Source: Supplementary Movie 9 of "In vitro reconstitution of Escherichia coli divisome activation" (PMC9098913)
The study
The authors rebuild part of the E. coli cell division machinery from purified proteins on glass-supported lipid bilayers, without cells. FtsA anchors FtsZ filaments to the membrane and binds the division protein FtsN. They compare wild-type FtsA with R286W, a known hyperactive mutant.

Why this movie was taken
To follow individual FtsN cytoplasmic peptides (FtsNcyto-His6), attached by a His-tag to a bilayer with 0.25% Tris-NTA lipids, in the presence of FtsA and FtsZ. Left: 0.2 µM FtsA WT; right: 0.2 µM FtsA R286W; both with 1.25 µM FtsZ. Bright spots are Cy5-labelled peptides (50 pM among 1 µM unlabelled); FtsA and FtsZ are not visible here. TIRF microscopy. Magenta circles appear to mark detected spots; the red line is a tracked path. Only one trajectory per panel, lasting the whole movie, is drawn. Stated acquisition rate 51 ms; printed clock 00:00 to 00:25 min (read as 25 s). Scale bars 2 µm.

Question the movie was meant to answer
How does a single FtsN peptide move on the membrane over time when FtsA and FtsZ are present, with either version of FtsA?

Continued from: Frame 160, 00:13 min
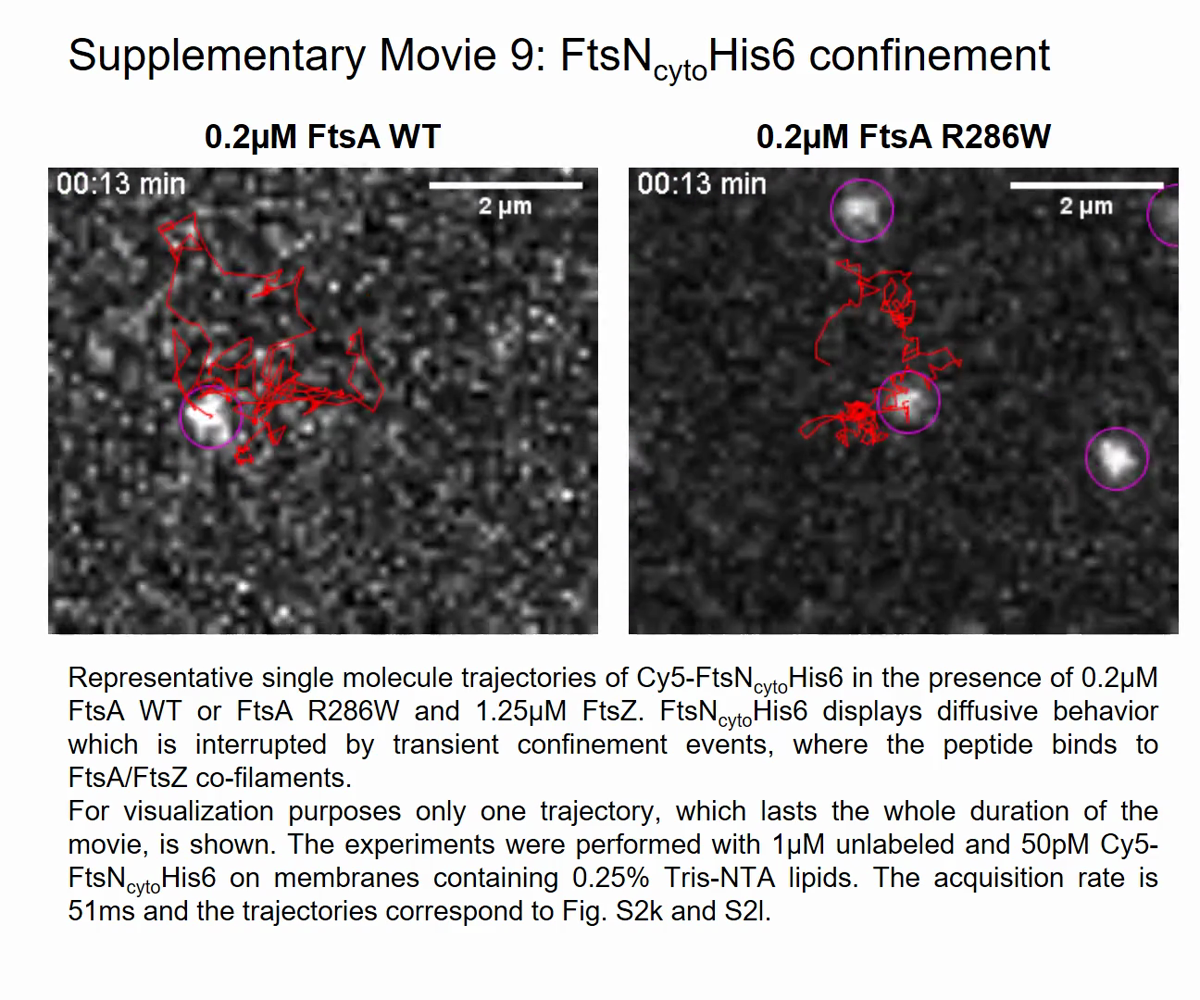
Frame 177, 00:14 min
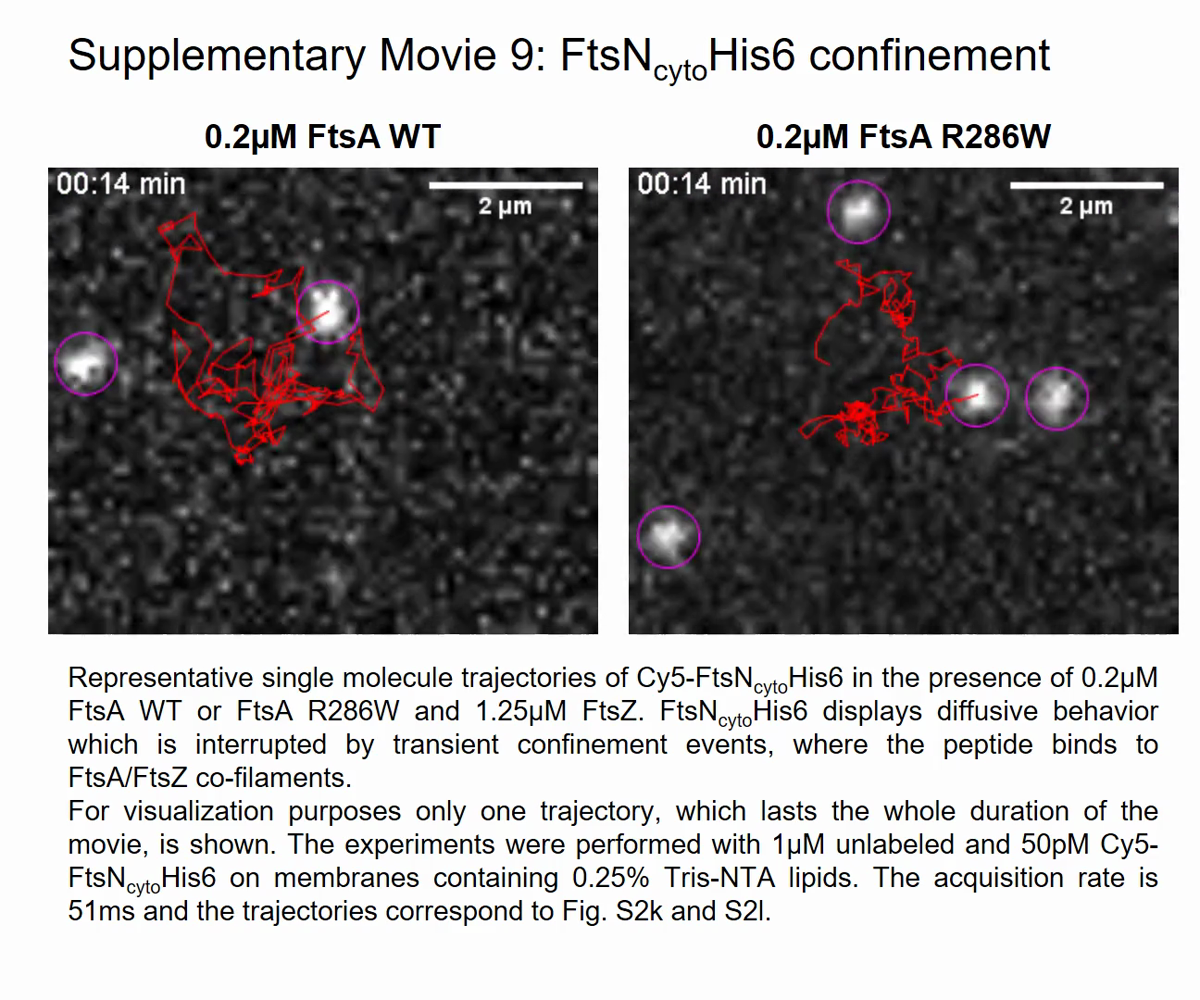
FtsN's tail probably goes through another short capture with wild-type FtsA. The tracked peptide barely moves at first and then slides about 0.6 µm to the lower fringe of its old patch. In the sampled frames it stays within about 0.2 µm there for roughly a third of a second, then leaves by about 0.75 µm and runs another 1.2 µm or so, a return to diffusive speed. Pausing again where its track had already clustered fits a lasting filament site that binds weakly, though a membrane defect remains possible. A second peptide appears near the edge, having either diffused in or bound from solution.

With R286W, the tracked peptide shifts within about half a micrometre, then steps out by a similar distance onto new membrane, so it was loosely confined at most. Its upper neighbour extends its hold, staying within about 0.25 µm throughout, while another drifts over 1 µm. This neighbour is thus the stronger capture candidate here, although a stuck peptide would look the same.

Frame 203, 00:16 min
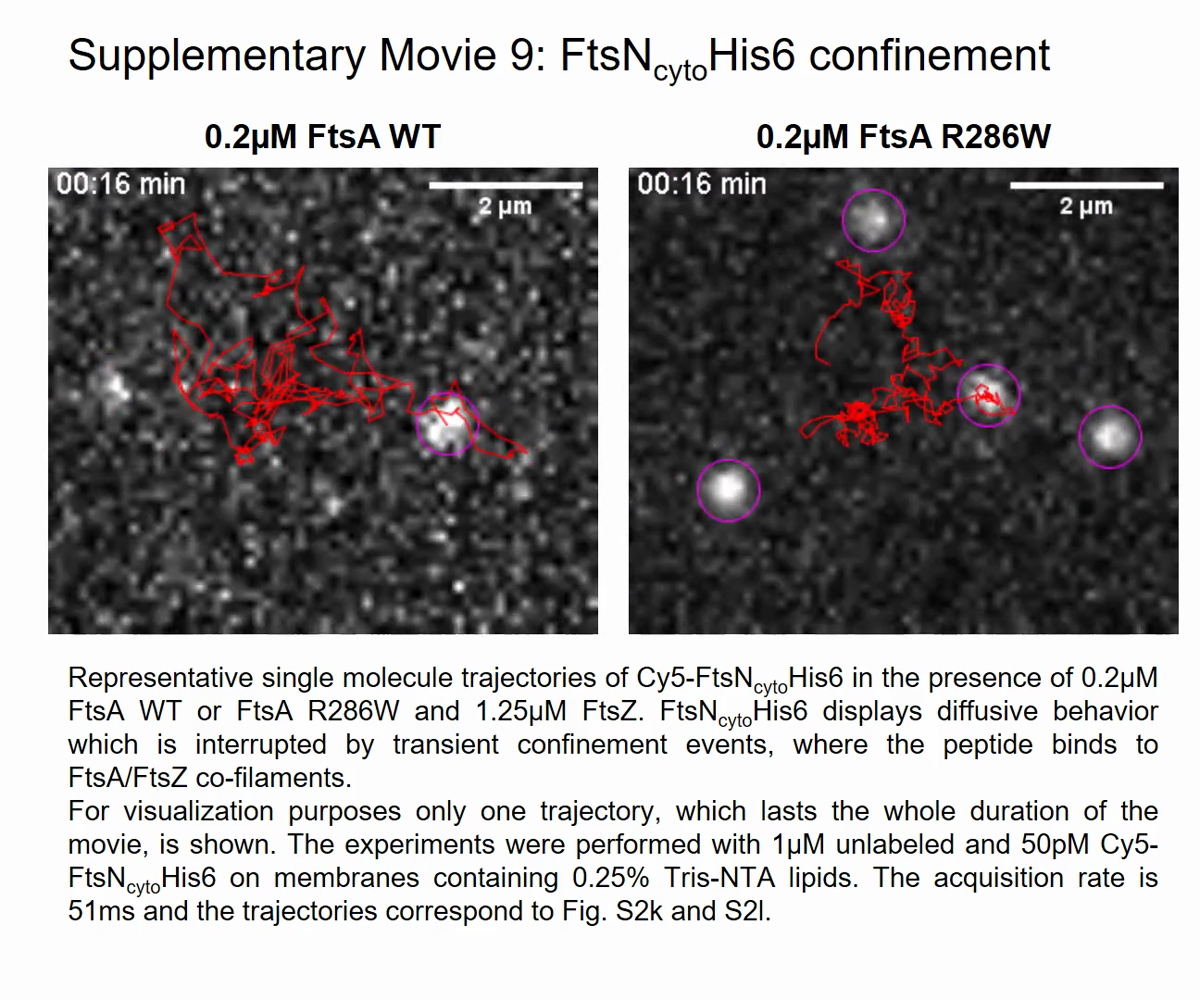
With R286W, the tracked FtsN peptide slows further and may be held by FtsA for part of the time. The new membrane it had just reached becomes a fourth patch: for about a second and a half by the clock it stays within about 0.3 µm of one point, its path folding into an area roughly 0.6 µm wide. Short rebinding along a filament bundle fits, but its steps are so small throughout that a random walk alone would often linger this long, so the patch by itself does not show binding. Two neighbours meanwhile travel almost 1 µm each, so the bilayer is still fluid, while the upper one remains within about 0.5 µm of the place it has kept since early in the recording. A walker with its step size would normally have spread over micrometres by now, so that neighbour is truly confined, by filaments or by a membrane defect.

With wild-type FtsA, the tracked peptide is mostly free. It crosses its earlier path, runs about 2 µm onto unexplored membrane, lingers briefly near the far end and turns back by about 0.7 µm. The turn and pause need no binding. Its neighbour wanders to the edge and back, then fades; blinking, bleaching, motion blur or detachment could explain that.

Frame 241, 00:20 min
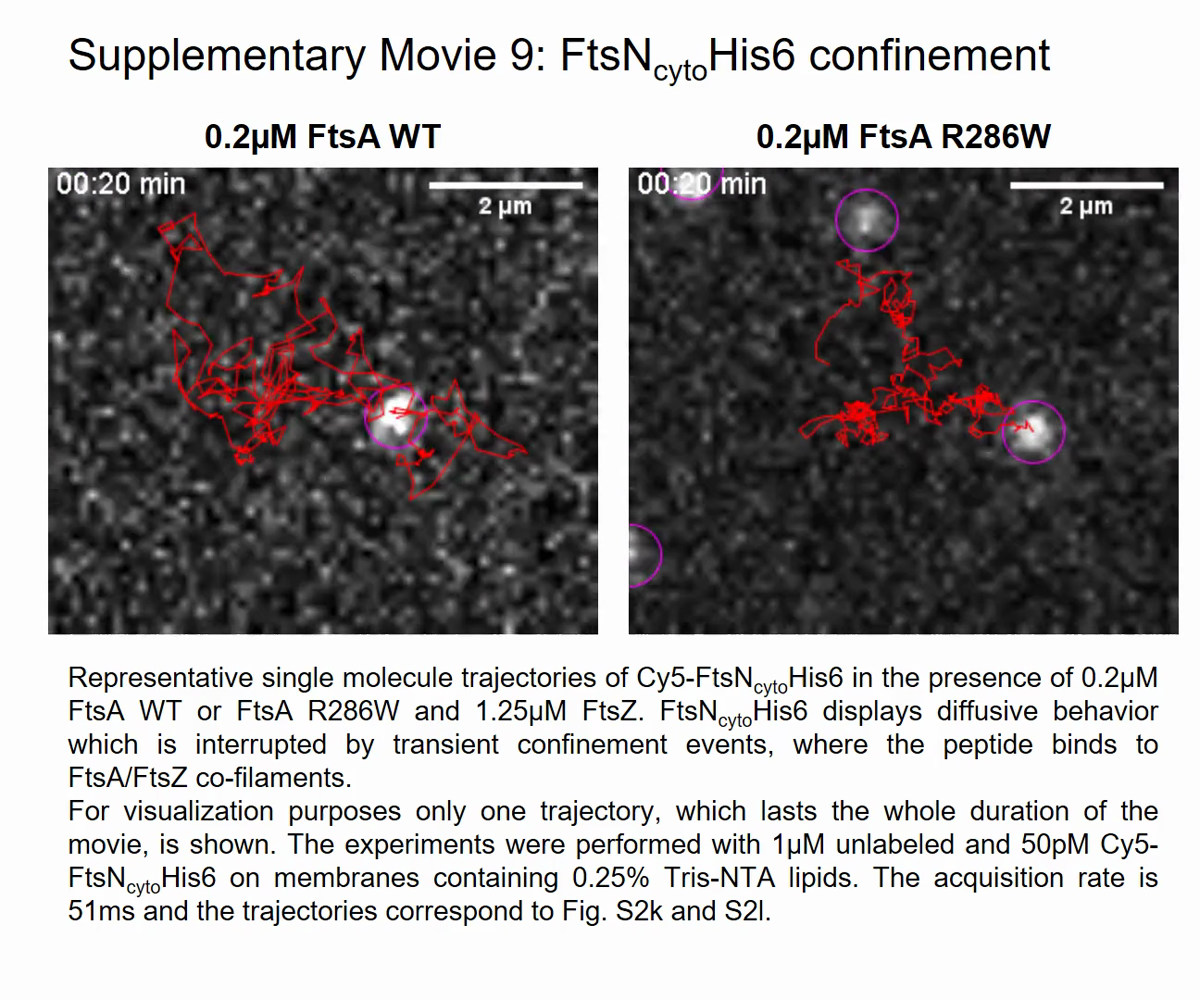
Wild-type FtsA now gives the clearest sign of holding FtsN and letting it go. The tracked peptide moves about 1 µm, turns back by roughly 0.4 µm, then stays at almost the same spot for more than a second and a half by the clock, its path balled into a knot some 0.2 µm across. Free diffusion would have carried it micrometres in that time, so capture by an FtsA–FtsZ filament fits well. It then leaves by about 0.7 µm, showing that the hold is reversible and arguing against permanent sticking. The faded wild-type neighbour reappears nearby, so its dye had probably blinked or blurred rather than bleached; it later vanishes again.

With R286W, the tracked peptide remains within about 0.4 to 0.5 µm in its fourth patch for about two more seconds, nearly still for about half a second of it, then works out by roughly 0.7 µm onto new membrane. Brief captures within slow diffusion would look like this, though slow diffusion alone could too. Its upper neighbour still wobbles within about 0.45 µm, while two others reach the field's edges. The wild-type hold is therefore well marked and the R286W one is not, but these few peptides cannot rank their affinities.

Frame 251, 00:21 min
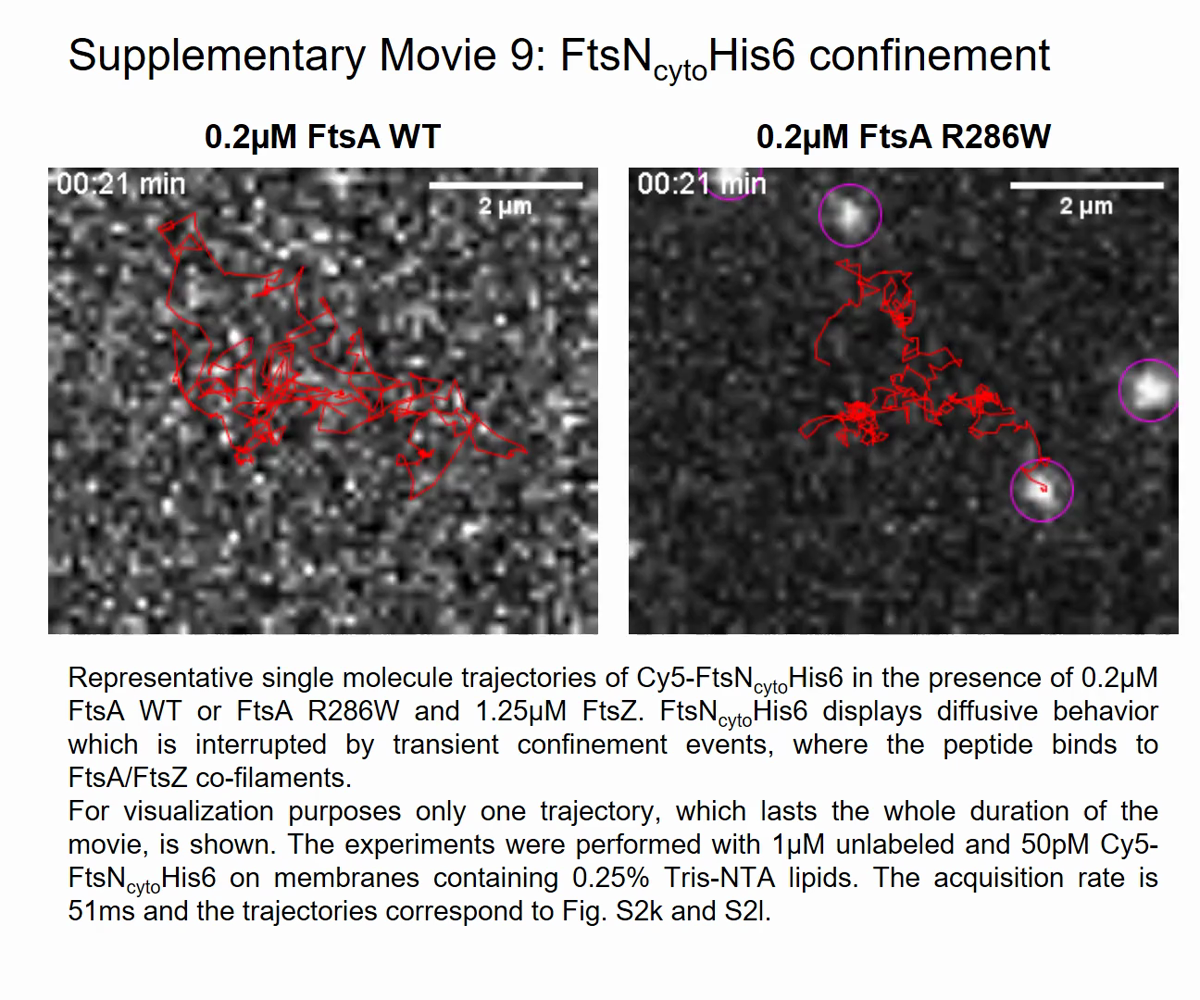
With wild-type FtsA, FtsN's tail stays free after its long hold, until its signal is lost. The tracked peptide moves about 0.65 µm, slows briefly, then doubles back and runs more than 1 µm toward its old patch, a diffusive pace with no sign of recapture. No spot is then distinguishable in the current frame. The peptide was bright and moving when last seen, so Cy5 bleaching, a blink or loss of its lipid anchor are all possible, and the loss does not measure FtsA release. The grainier background is probably display rescaling once the bright peptide is gone, not new peptides arriving.

With R286W, the tracked peptide moves about 0.35 µm, stays almost still for several frames, then continues in similar steps to about 0.8 µm from its start. This resembles a short capture and release, though chance small steps could mimic it. Its upper neighbour remains within about 0.4 µm, still probably held, while another peptide enters from the edge.

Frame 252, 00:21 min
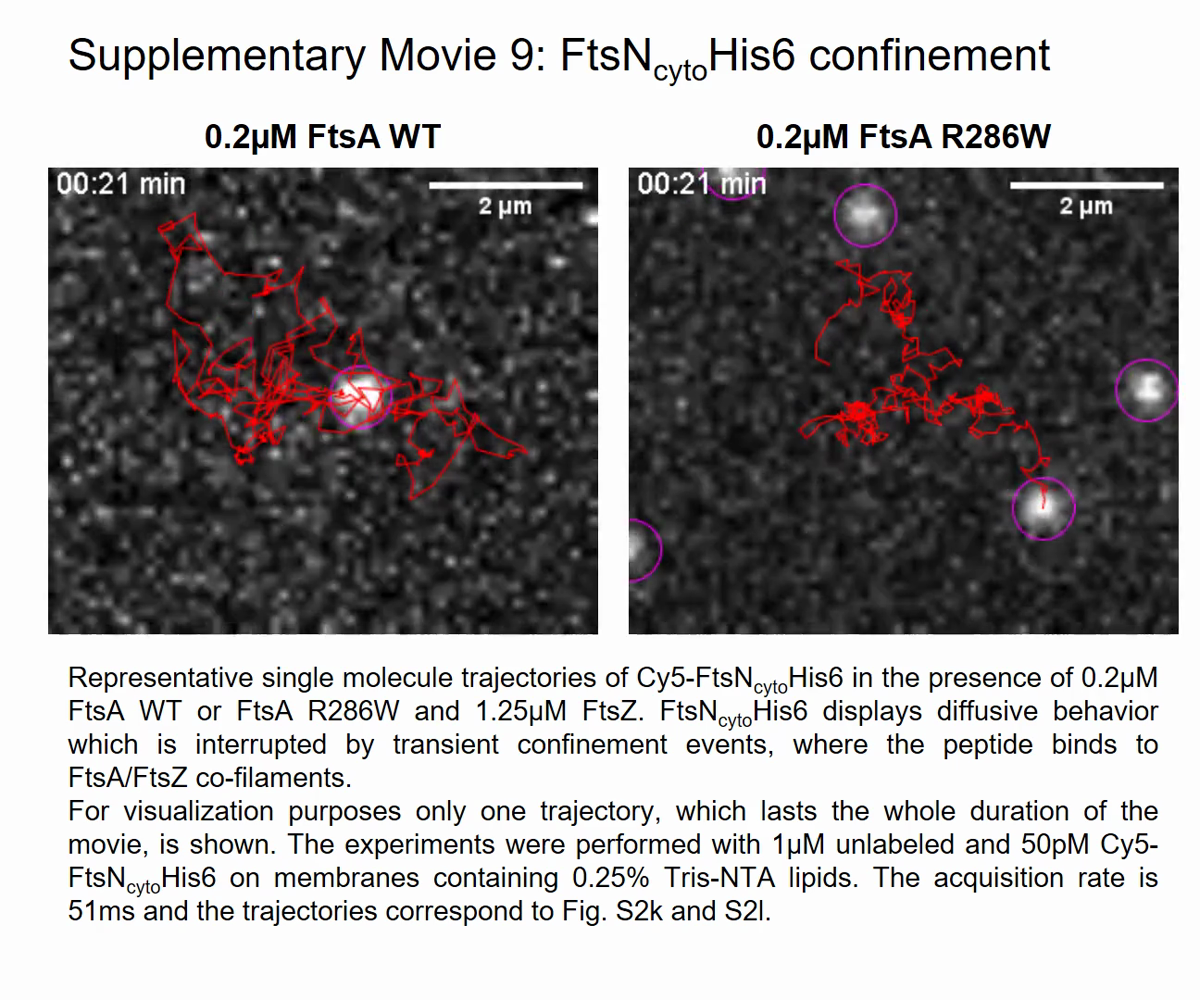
With wild-type FtsA, FtsN's tail was probably on the membrane all along, its Cy5 dye briefly dark. A bright, compact peptide is detected again within roughly 0.4 µm of where the path had broken off, a distance the free peptide could diffuse in one or two frames. That makes bleaching or loss of the lipid anchor, which I left open last time, unlikely, although a different peptide landing there cannot be excluded. The background grain also subsides as the peptide returns, supporting display rescaling. The compact spot suggests little motion during this exposure, but one reappearance does not show capture by FtsA.

With R286W, the tracked peptide slides about 0.25 µm farther onto new membrane, with no sign yet of recapture. Its upper neighbour shifts only about 0.2 µm, within its usual range and so still probably held. The recent arrival near the edge barely moves, too briefly to call binding, and another peptide appears at the opposite edge.

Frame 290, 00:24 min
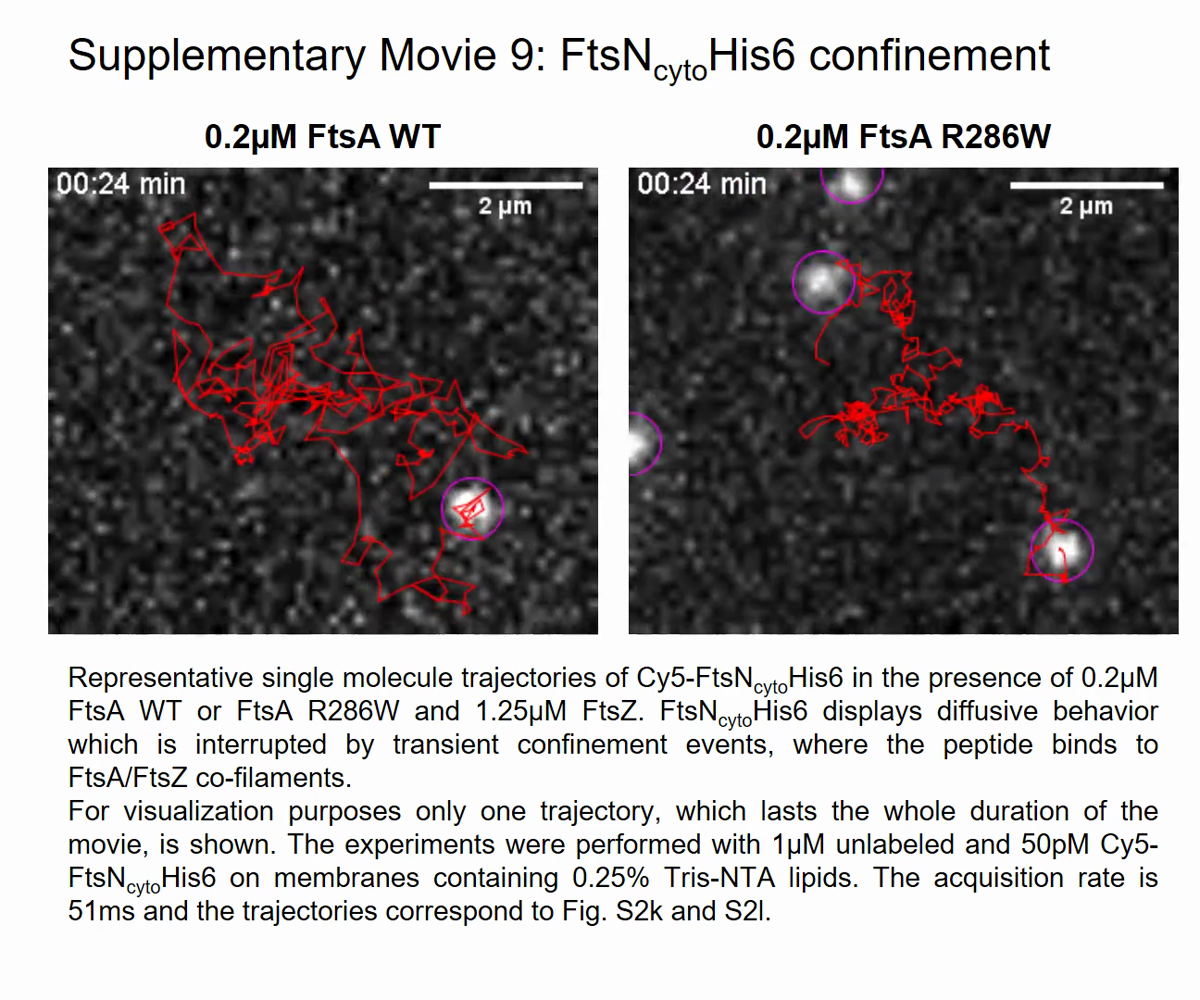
With R286W, FtsN's tail now comes to its firmest stop so far, probably a capture by FtsA. After sliding about 1 µm onto new membrane, the tracked peptide stays within about 0.1 µm for roughly a second by the clock, stiller and for longer than at any earlier patch. It then hops about 0.4 µm and is motionless again over the last few frames, as if passed from one binding site to a neighbouring one. A bilayer defect could hold it too, though two separate stops make a single defect less likely. Its upper neighbour keeps its place for most of the interval, then seems to shift about 0.5 µm to the edge. A newcomer passes close by, however, so their identities could be swapped.

With wild-type FtsA, the reappeared peptide slides freely for most of the interval. It runs about 2 µm onto unexplored membrane, works a further 1.5 µm or so sideways with some doubling back, and moves off about 1 µm. It then ranges over roughly 0.6 µm with steps of up to half a micrometre, too lively for a firm hold, and almost stops only in the last five frames. That stop may be a new capture, away from its old patch, so binding sites are probably spread across the filament network.

